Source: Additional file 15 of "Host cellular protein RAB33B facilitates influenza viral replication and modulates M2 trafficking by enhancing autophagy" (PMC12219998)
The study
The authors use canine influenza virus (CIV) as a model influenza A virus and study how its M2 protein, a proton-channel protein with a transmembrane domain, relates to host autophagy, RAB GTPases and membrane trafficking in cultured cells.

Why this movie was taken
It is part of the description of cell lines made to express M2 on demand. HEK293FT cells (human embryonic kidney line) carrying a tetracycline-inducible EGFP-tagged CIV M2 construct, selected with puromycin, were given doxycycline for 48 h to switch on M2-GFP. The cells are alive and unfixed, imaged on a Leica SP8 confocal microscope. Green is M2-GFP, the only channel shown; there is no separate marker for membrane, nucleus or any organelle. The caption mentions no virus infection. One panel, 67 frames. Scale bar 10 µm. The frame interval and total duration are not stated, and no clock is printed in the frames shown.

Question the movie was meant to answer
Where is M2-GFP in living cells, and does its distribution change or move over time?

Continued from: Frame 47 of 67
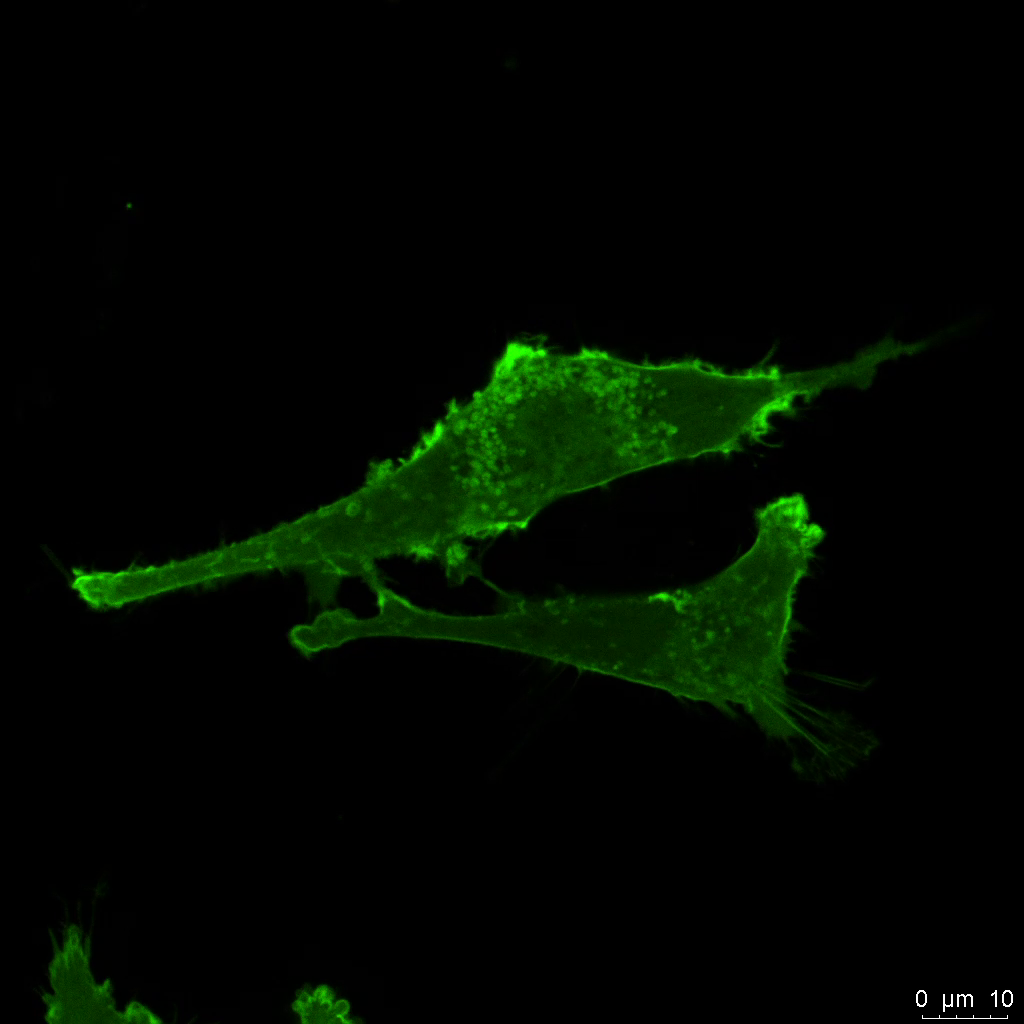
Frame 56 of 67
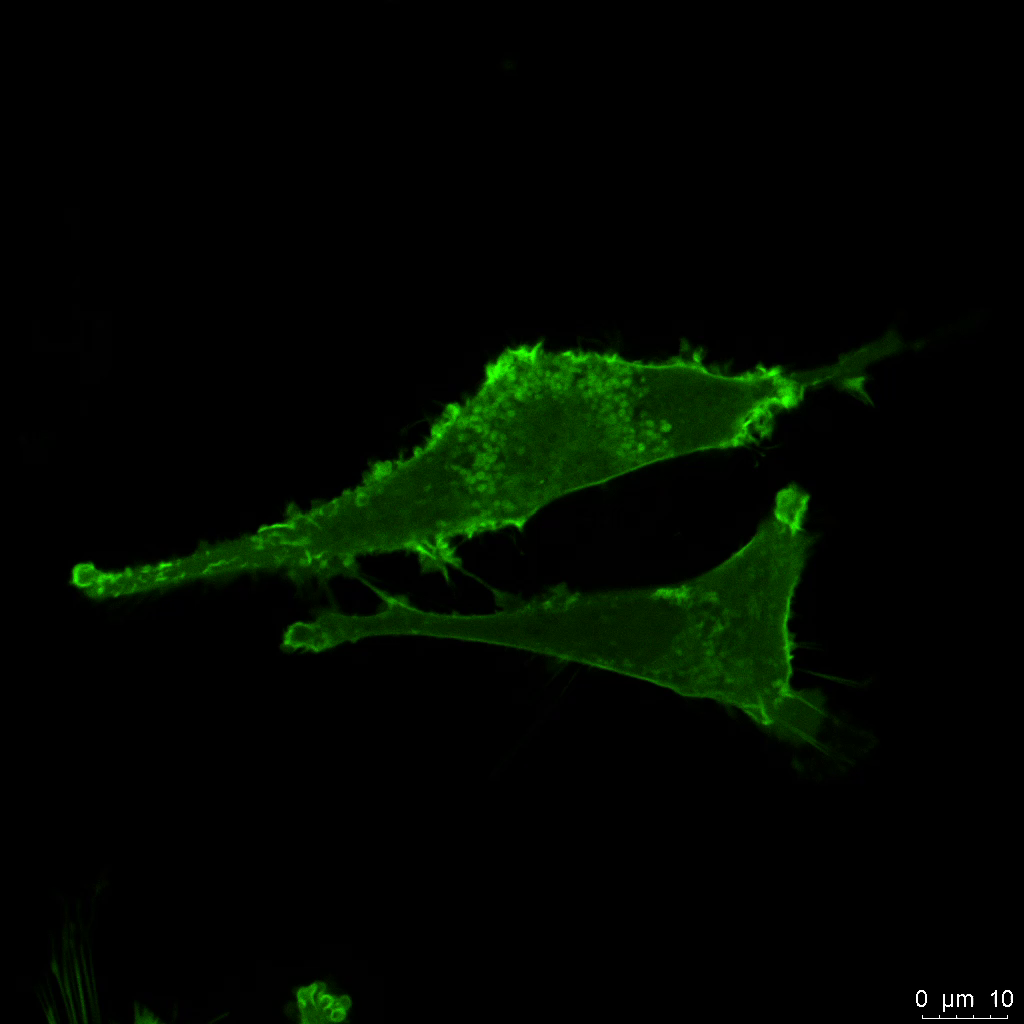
A neighbouring cell at the field's edge shows how the M2-coated fibres arise: its spiky margin withdraws around mid-interval and leaves a row of long, parallel strands where cytoplasm had been. This supports reading the lower cell's fingers as retraction fibres. A second edge cell, visible only as a cluster of M2-rimmed blebs, keeps changing lobes. The lower cell keeps re-invading its old corner, its dim sheet advancing roughly 3 µm more between the fibres while a bright ridge forms behind it, probably a ruffle on the thicker margin. Its opposite process loses ground: the folded rim shrinks to a narrow, hollow knob. The tail rounds up again, then crumples.

The upper cell tapers its long arm to a small loop as M2-rich ridges multiply along it, probably surplus plasma membrane folding. Its sheet that bridged to the lower cell's tail withdraws, leaving threads, so that contact was temporary.

The perinuclear compartments stay clustered. The arm's isolated ring can still be followed, now close beneath the margin but with no visible fusion. The lower cell's dots give way to a finer, more thread-like pattern, which could be tubules or a focus shift.

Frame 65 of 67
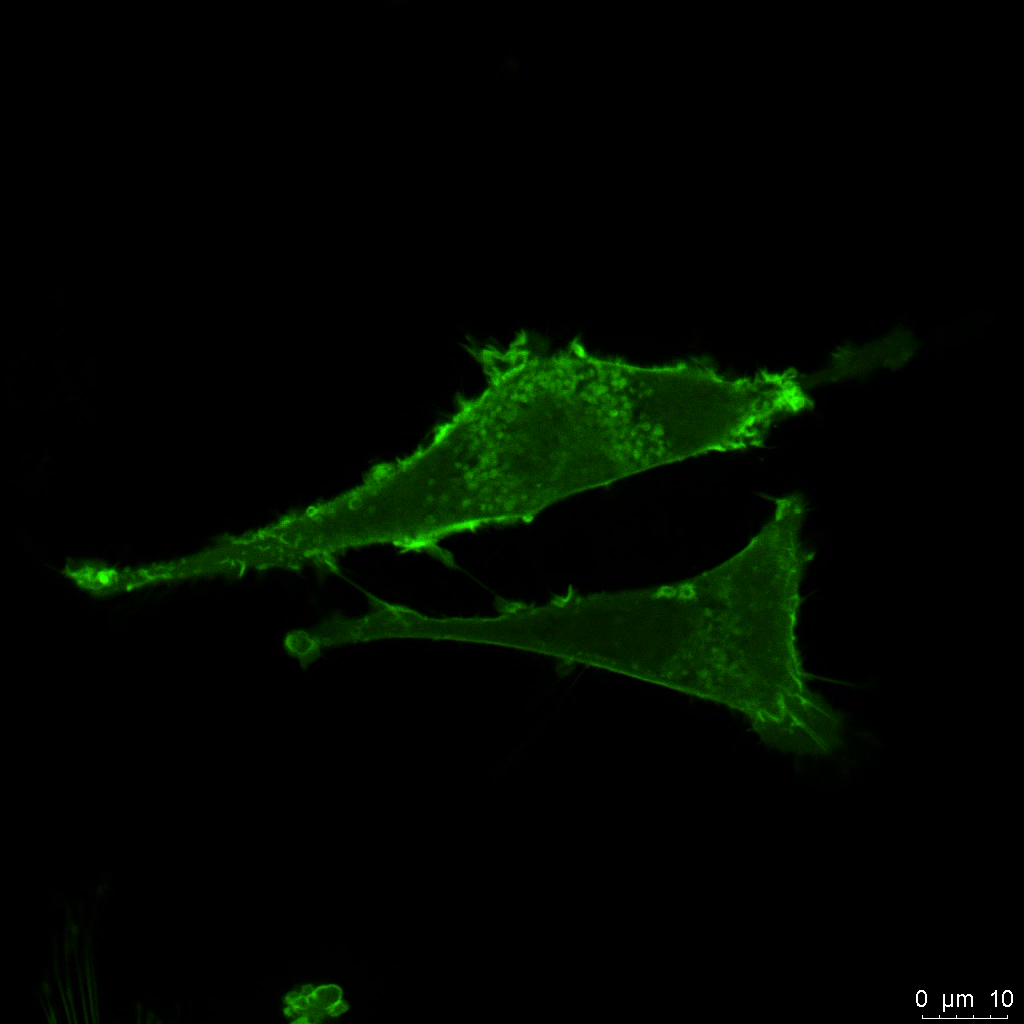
The lower cell gives up its once-dominant process while it consolidates the re-invaded corner. The process's hollow knob shrinks to a thin hooked spike by mid-interval, with little regrowth afterwards. At the opposite corner the dim sheet broadens into a rounded lobe and advances about 2 µm more by mid-interval, then stalls and draws back slightly, while the ridge behind it breaks into short folds. The tail narrows, then rounds into a single rimmed knob about 3 µm across.

In the same cell, the bright patch beside its upper margin resolves in place into two adjacent M2-rimmed rings, each nearly 2 µm wide. Ruffles closing into macropinosomes could produce these, which would bring surface M2 inside, but curled surface folds or swollen vesicles coming into focus fit equally well.

The upper cell raises a spiky ruffle near its nucleus and packs its blunt end into a dense mass; the ridges along its arm persist, though they keep rearranging. Its perinuclear compartments stay clustered, and the isolated ring in the arm barely moves. The lower cell's dots reappear, so the thread-like pattern was probably focus, not lasting conversion to tubules.

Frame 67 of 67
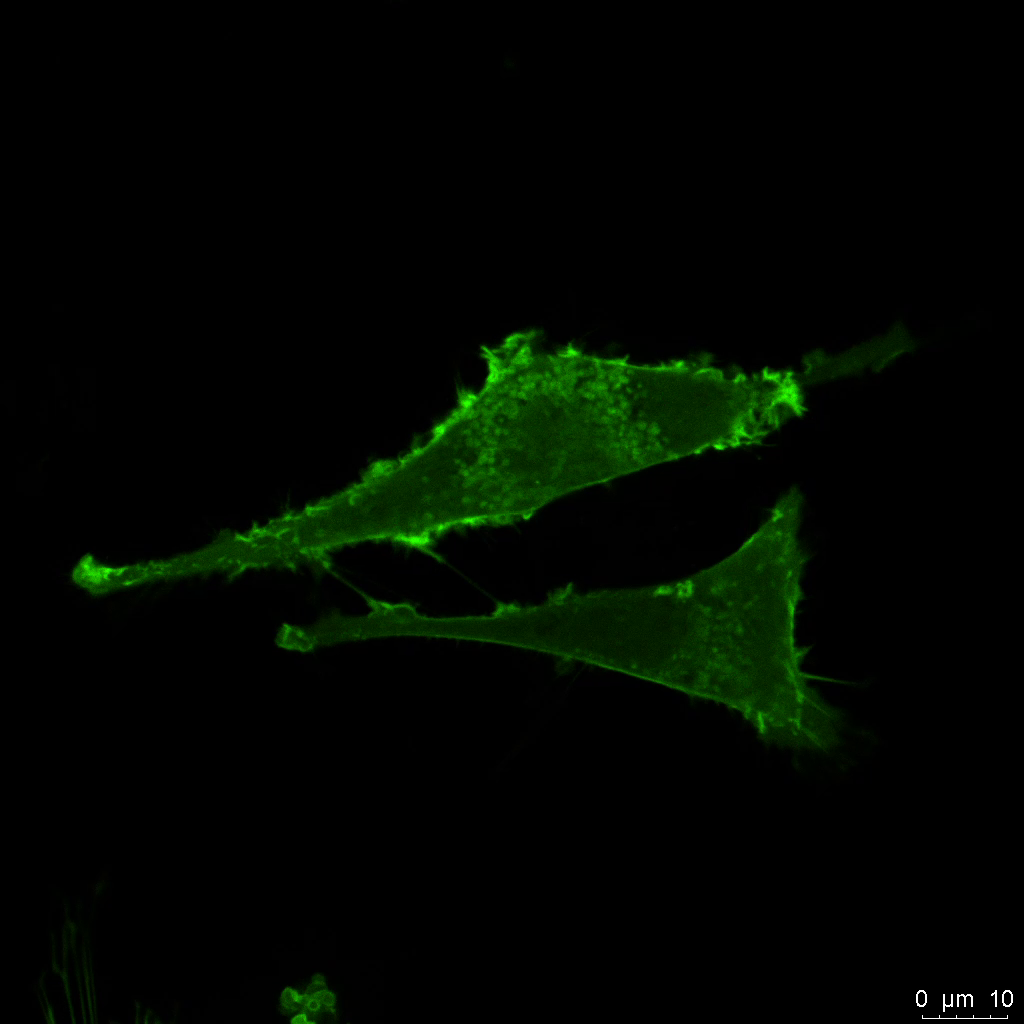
The lower cell's paired rings lose their clean shape without moving inward. One flattens into a small bright patch and the other becomes angular and beaded, both still beside the margin. Membrane folds crumpling at the surface explain this better than macropinosomes travelling inward, though collapsing vesicles or a focus change remain possible, so the rings are not evidence of M2 uptake.

Edge remodelling otherwise continues on a small scale. The lower cell's tail knob buckles from round to angular, its hooked spike blunts beside a faint membrane skirt, and the re-invaded corner's sheet draws back by about 1 µm. The upper cell curls its arm tip into a compact cap and draws one bridge into a thinner thread.

The perinuclear compartments end the movie still clustered around the nucleus, although those on the far side lie 3–4 µm nearer the arm than at the start, as if carried along when the broad far process was withdrawn. M2-GFP therefore occupies two main visible pools: a surface pool continually reshaped with the plasma membrane, and vesicles that keep their place relative to the nucleus. Exchange between them is unresolved, not excluded, and the vesicles' identity needs markers.

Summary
HEK293FT cells making M2-GFP hold it in two main visible pools: the cell surface and internal vesicles. Both are already filled at frame 1, after 48 h of induction, so the movie shows maintenance rather than first arrival. The surface pool follows plasma membrane that the cells constantly fold, extend and withdraw, probably through actin and adhesion, which are unlabelled. The lower cell collapses its rounded protrusion (frames 6–11), repackages that membrane into fingers (frame 19) and draws back, leaving anchored fibres (frames 22–29). It builds a process at the opposite corner (frames 22–38), then loses it while a thin sheet re-invades the old corner (frames 47–65). The upper cell pulls in its broad far process (mainly frames 22–29), touches the lower cell's tail with a temporary sheet (frames 42–53) and gathers ridges along its arm from about frame 44. Its M2-rimmed compartments stay clustered around the probable nucleus throughout, those on the far side shifting 3–4 µm toward the arm. Total signal falls steadily by about 40%, probably mostly bleaching. The frame interval is unknown, so no speeds can be given.

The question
The movie answers this partly. It clearly shows M2-GFP at the cell surface, including fine fibres, and on the rims of internal vesicles (frame 1), plus diffuse interior signal of uncertain origin. The surface distribution changes continually, but largely because the membrane itself changes shape (frames 19, 29, 56 and 67). The upper cell's vesicles jostle and move with the nucleus, without net dispersal; the lower cell's dots rearrange, but cannot be tracked individually. One isolated ring in the upper cell's arm can be followed for most of the movie: it moves about 2 µm toward the nucleus (frames 22–29), back again (frames 29–38), and then stays nearby. Exchange between pools is neither shown nor excluded, and without markers the vesicles cannot be named.

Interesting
First, the upper cell packs in many roughly 1 µm compartments, whereas the lower cell, about half as bright inside, holds mainly small dots (frames 1 and 29). M2 dose might control vesicle swelling, perhaps through its proton channel. Confidence is high in the difference but low in the cause, with only two cells well seen. Doxycycline titration, LAMP1, RAB and LC3 markers, pH probes and a channel-dead M2 would test it.

Second, the lower cell's sheet returns between fibres left by its retraction (frames 29, 47 and 56). The fibres may preserve adhesions that guide re-spreading, as after mitosis in other cells [PMC7614879]. Confidence is moderate in the sequence, low in guidance. Labelled integrin or paxillin and laser cutting of fibres would test this.

Third, an M2-rimmed sphere about 2 µm wide sits on the upper cell's margin from frame 1 to about frame 33, then slides along it, dims and disappears by frame 38. It may have been released. M2 can drive membrane scission in viral budding [PMC5357790], but this sphere is far larger than a virion and an ordinary bleb fits too. Confidence is low; fast z-stacks, an external dye and a GFP-only control would decide. The lower cell's paired rings (frames 65–67) crumple in place and are more likely folds than macropinosomes; dextran uptake would test that.

